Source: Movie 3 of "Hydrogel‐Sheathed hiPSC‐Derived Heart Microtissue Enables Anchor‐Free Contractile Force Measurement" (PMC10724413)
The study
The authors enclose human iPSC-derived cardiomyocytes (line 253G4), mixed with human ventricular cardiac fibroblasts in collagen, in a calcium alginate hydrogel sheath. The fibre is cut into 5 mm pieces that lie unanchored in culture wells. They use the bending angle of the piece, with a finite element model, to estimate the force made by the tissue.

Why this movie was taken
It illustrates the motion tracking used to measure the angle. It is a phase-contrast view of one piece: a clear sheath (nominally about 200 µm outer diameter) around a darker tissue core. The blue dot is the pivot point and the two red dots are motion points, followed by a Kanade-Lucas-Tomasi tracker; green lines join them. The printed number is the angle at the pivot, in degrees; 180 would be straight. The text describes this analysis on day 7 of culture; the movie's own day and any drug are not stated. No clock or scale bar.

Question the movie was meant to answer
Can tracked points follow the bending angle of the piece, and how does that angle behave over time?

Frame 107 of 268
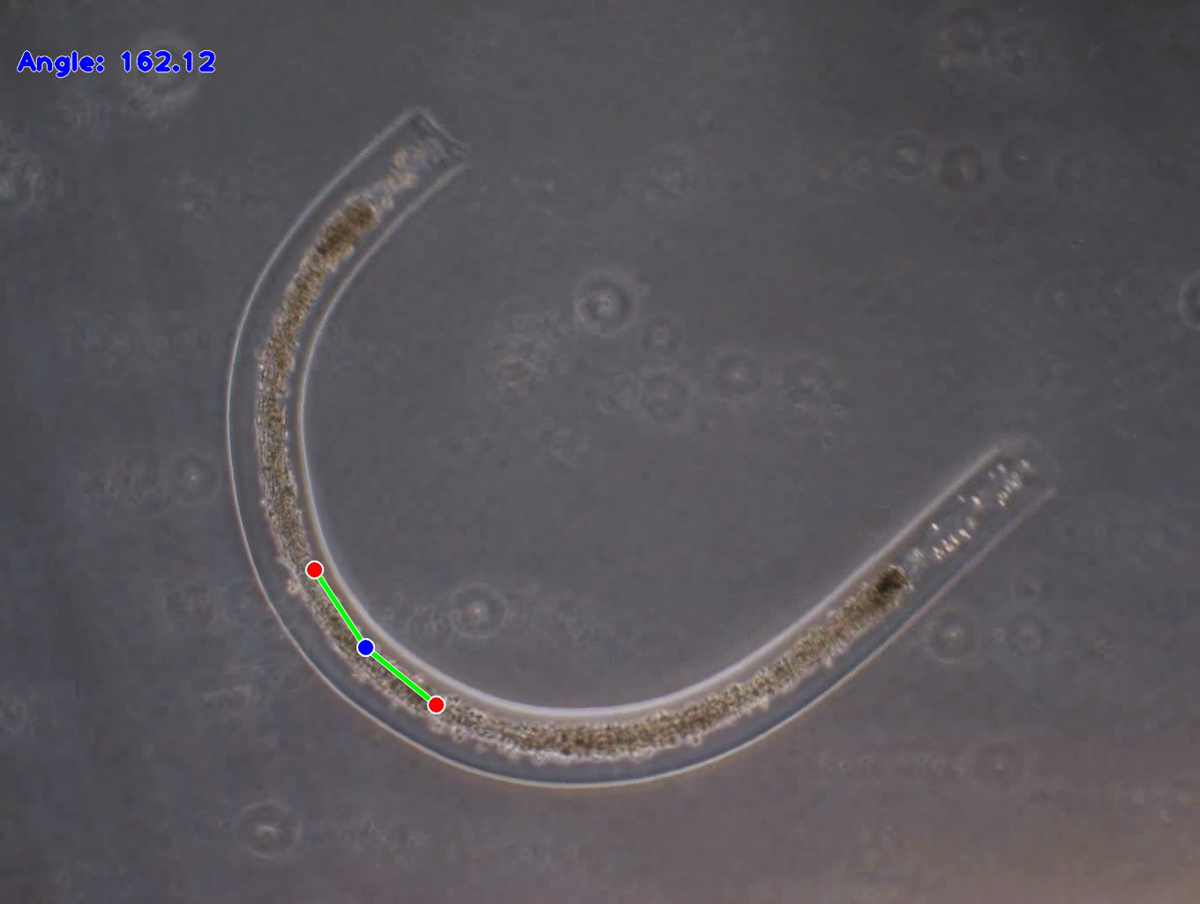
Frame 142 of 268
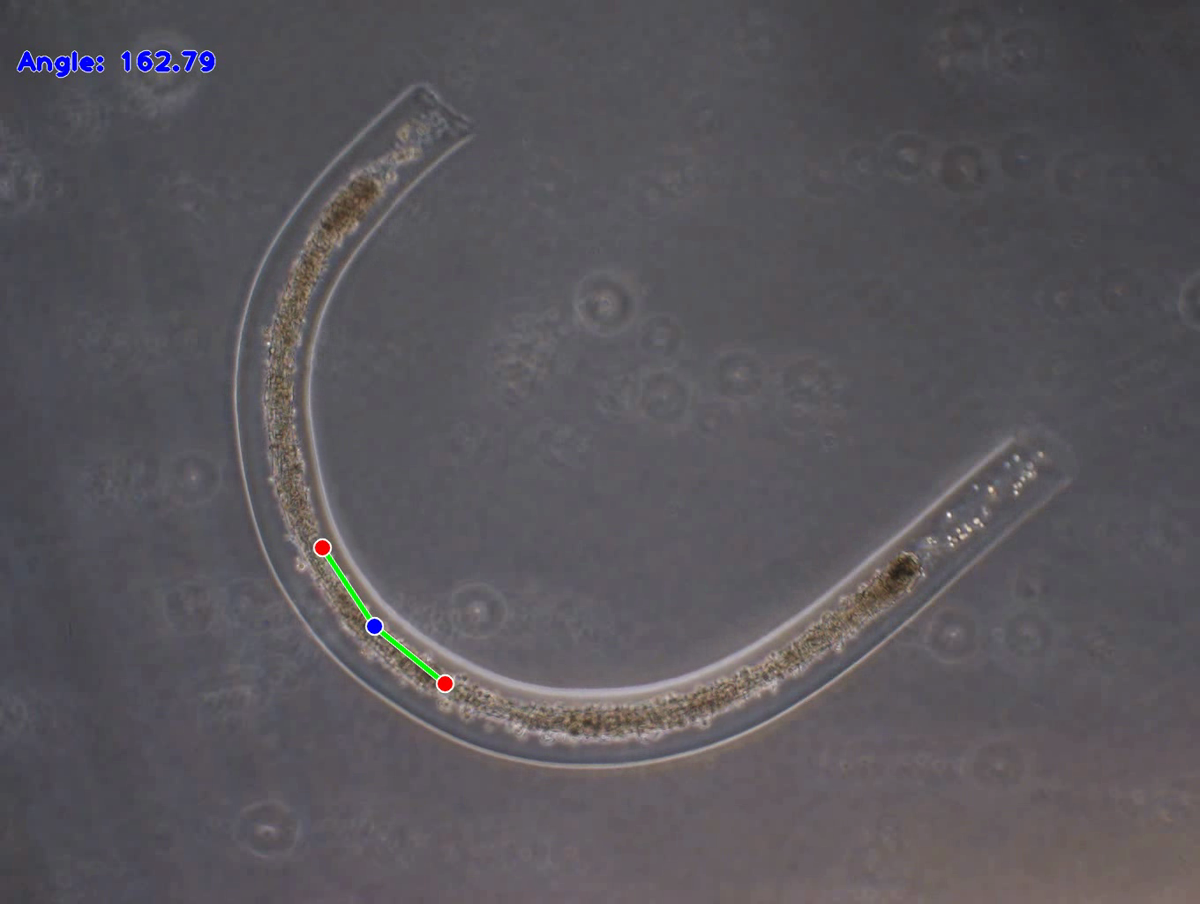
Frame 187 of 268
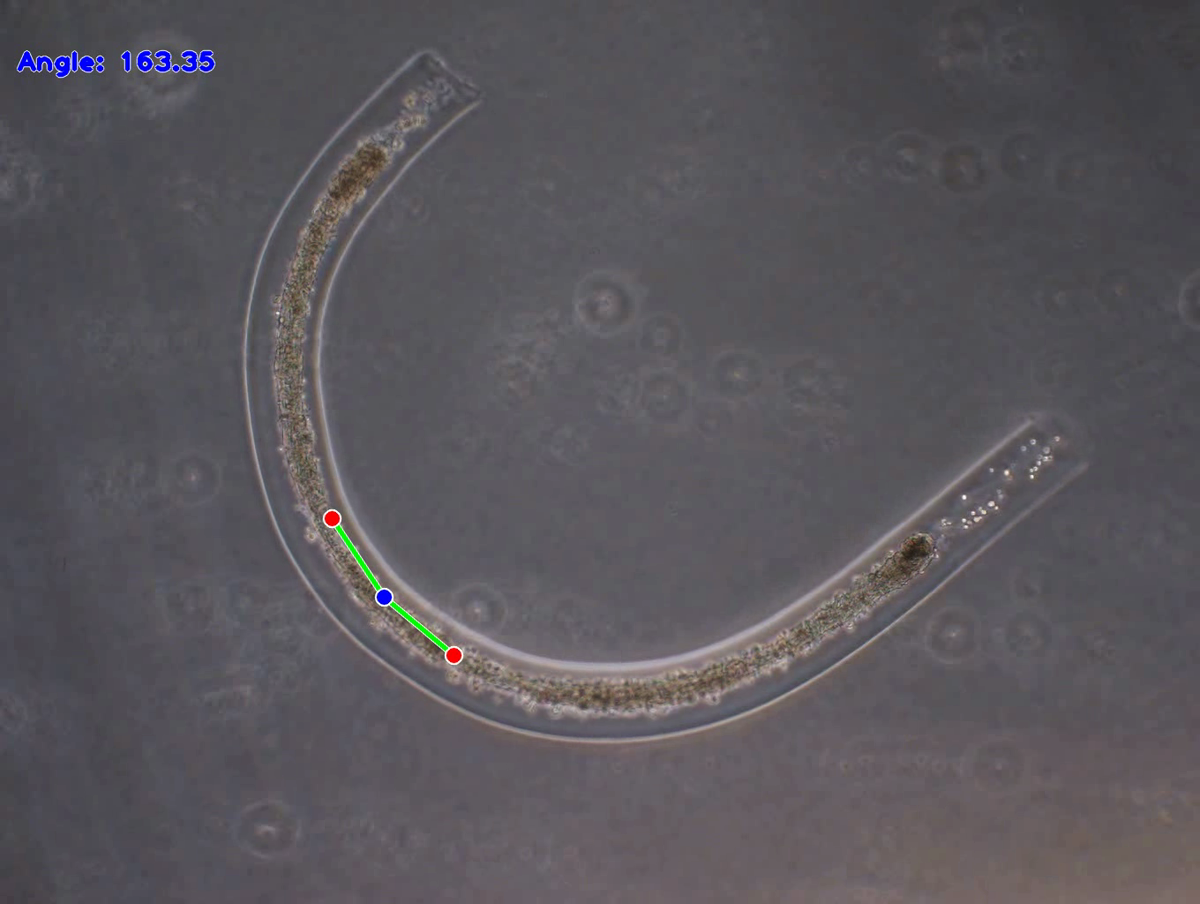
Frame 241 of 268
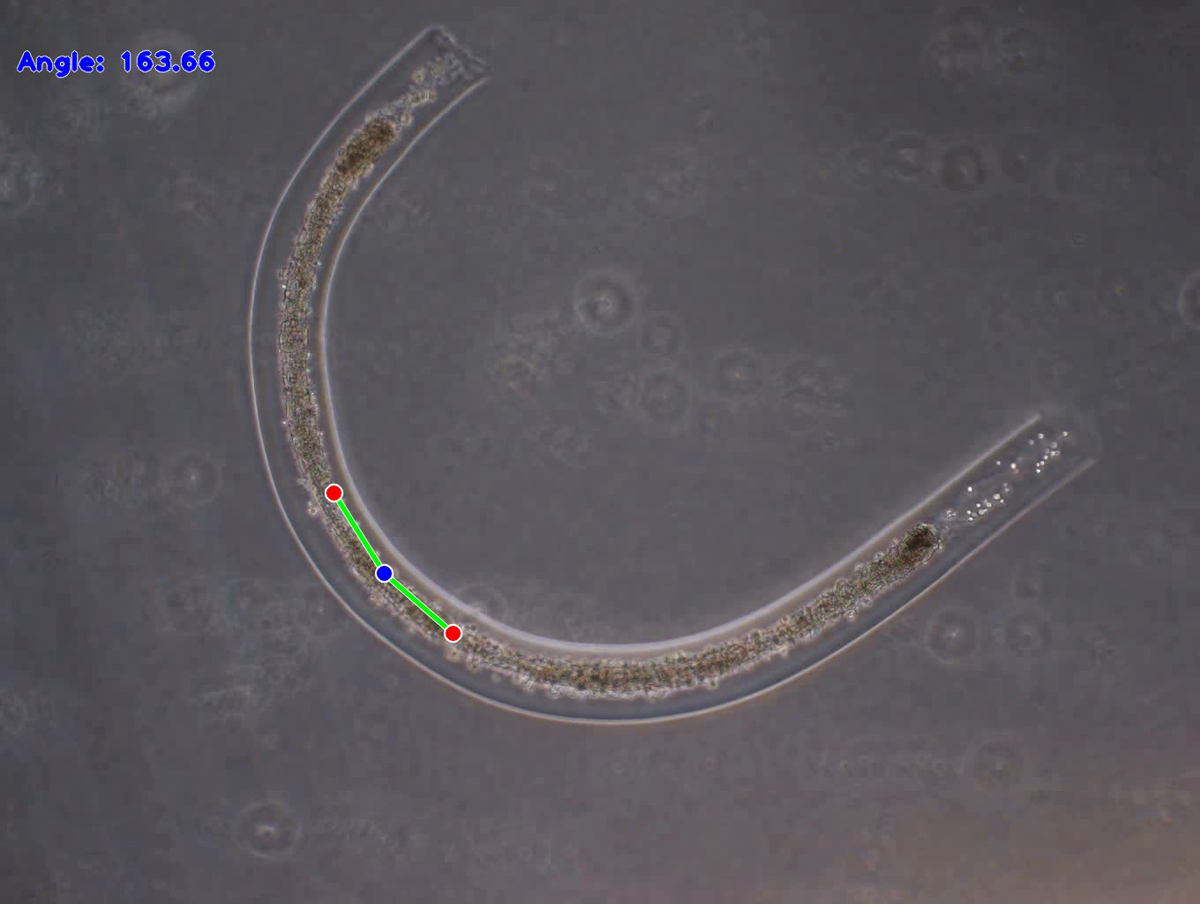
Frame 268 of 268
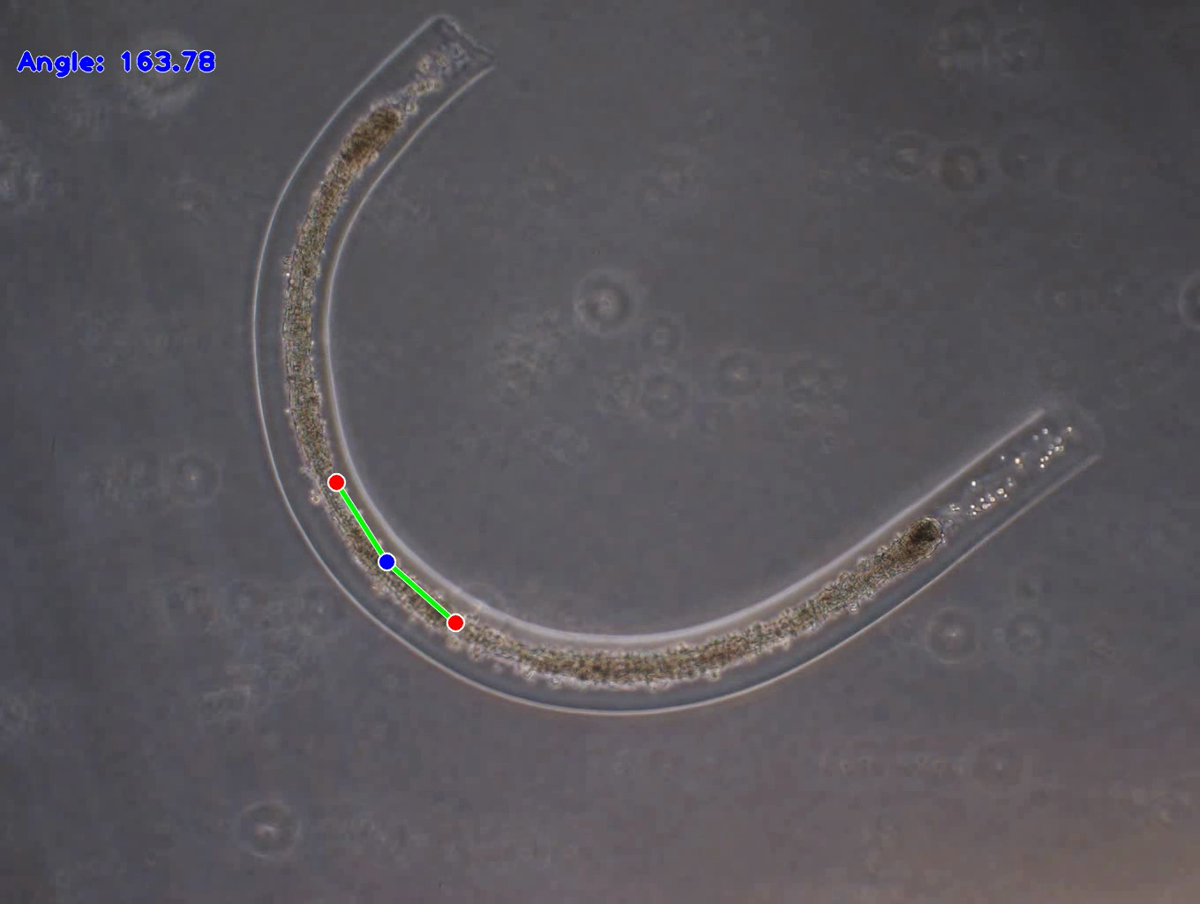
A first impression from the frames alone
The rhythm changes through one long pause and then settles at a steadier, slower pace. In the kymograph, beat spacing drifts from about 10-11 frames to about 12. One gap of nearly 16 frames follows (about 162-178), and the next six beats are spaced evenly at about 13-14 frames. The longest interval marks the change and is not part of the later rhythm. Smooth cooling or slow chemical change would predict gradual slowing without an overshoot. Inference: the leading pacemaker cells may have paused, or lost capture of the cord, and another group took over at its own rate. A single late beat during gradual slowing is the plain alternative. The movie shows one transition and has no clock, and the pacing is not described.

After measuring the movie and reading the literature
Heart cord's leading end switches as beat slows
In one short cord of lab-grown human heart tissue, the beat slows by about a quarter with one late beat, and over the same few beats the arm that closes first changes from the left to the right, as might happen if a second natural pacemaker took over.

This is one event in one cord, and the decisive tests (calcium or voltage mapping, timestamps, a known-delay control) could not be run. The first reader saw a rhythm change through one long pause and guessed that other cells took over. The pause is real, the 'steadier' rhythm is not, and the guess gains some support.

The cord beats 22 times. Intervals stay near 10.5 frames for eight beats, lengthen to 12.8, then one lasts 15.7 (frames 162-178), followed by 13.7, 13.3, 14.0, 14.1, 14.4 and 14.3. The long one is 2.6 frames above the trend, against scatter of 0.16. Later beats are no steadier (CV 3.1% against 1.4%) and keep slowing. Twitch width stays near 3.7 frames in 22 of 22 beats, which argues against a changed camera rate and simple cooling, although those trackers reached their search limit at least once. No frame repeats in the pause, though frames 1-2 are nearly identical.

Which arm closes first? I tracked 19 new points along the core. The left arm leads in 11 of 11 early beats, by 0.3-0.7 frame. Beats 13-15 are intermediate (-0.16, 0.01, 0.10). The right arm leads in 7 of 7 beats after the pause, by 0.2-0.4 frame. A second method gives the same change. Relaxation shifts the same way, but from near zero rather than from a clear left lead. The change is graded: later at the left end, about nil at mid-cord, earlier at the right. A sigmoid centred on beat 13.5 fits better than steady drift. That is what a moving start site would give.

Evidence against: the order starts to change two to three beats before the pause, so the pause does not begin it. Lags are below one frame and scatter. Short segment pairs are noisy, one showing no significant change (p=0.13). The late order along the cord is not perfectly sequential, and one left segment hardly shifts in relaxation. The arms are mechanically joined and the piece slides, so altered friction remains possible. Fusion beats and a delayed first cycle are inference. Drug, temperature and frame times are unknown. None of the four other movies can test it.

The paper's text, Figures 2, 6 and 7 and supplement text do not report this; Figures 1 and 3-5 were not opened. Wandering pacemakers are known in heart-cell sheets, nearest in PMC8920264, also PMC9541716 and PMC4452796. This is a likely new case of a known kind. High-speed calcium or voltage mapping along one cord would settle it.

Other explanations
1. Gradual slowing plus one randomly late beat, same pacemaker (about 18%). For: fits the intervals best. Against: does not predict the change of arm order.
2. Mechanical cause, such as one arm changing contact with the dish while the piece slides (about 12%). For: the piece slides throughout and the ends go in and out of focus. Against: sliding is smooth whereas the lag changes within about four beats; each arm's amplitude is stable; relaxation shifts too. Not excluded.
3. Cooling, drug or medium change as sole cause (about 5%). For: rate falls with cooling, 1.31 Hz at 36 °C to 1.04 Hz at 32 °C in one group (PMC10098744); the paper tests propranolol. Against: twitch width appears unchanged, one beat overshoots, and order changes. Either could still be the trigger; the movie's drug state is unknown.
4. Uneven or inserted frames (about 3%). For: frames 1-2 are nearly identical. Against: no repeat in the pause; shared timing errors cannot reverse arm order.
5. Tracking or sub-frame aliasing error (about 2%). For: lags are sub-frame. Against: several landmark sets, thresholds and two methods agree.

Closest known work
Nearest, opened in passages: PMC8920264, 'pacemaker translocations', the pacemaker region relocating across consecutive beats in 2D stem cell-derived cardiomyocyte cultures on electrode arrays. Same phenomenon as inferred here. What is left as new is the setting: a free 3D human cord, read from bending, with the order changing over a few beats next to a late beat.
PMC9541716 (opened in passages): murine monolayers with irregular intervals, long pauses and abrupt changes of origin, mapped electrically.
PMC4452796 (opened in passages): rat monolayers in which several initiation sites drive the beat in turn, by calcium imaging.
PMC10098744 (opened in passages): hiPSC cardiomyocyte rate falls with cooling; a possible trigger.
PMC5684290 (abstract only): model in which the more stable cell sets the rhythm.
Eight searches found no report of this read from a free cord's bending; the search covers titles and abstracts only.

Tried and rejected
The angle from the three dots was too noisy to time beats by itself. Tip trackers lost their targets, and the first core trackers reached their search limit at least once; the arm-order result uses the new landmarks of a check. Failed scripts were rewritten. Template-aligned shifts have a relative zero, so absolute order rests on threshold times. Short segment pairs were noisy: R0-R5 v R4-R9 showed no significant change (p=0.13), and L4-dP v dP-R4 mixed signs early. Linear drift and changing arm rows explained the lag less well. Mixed-block intervals from s004 were rejected.

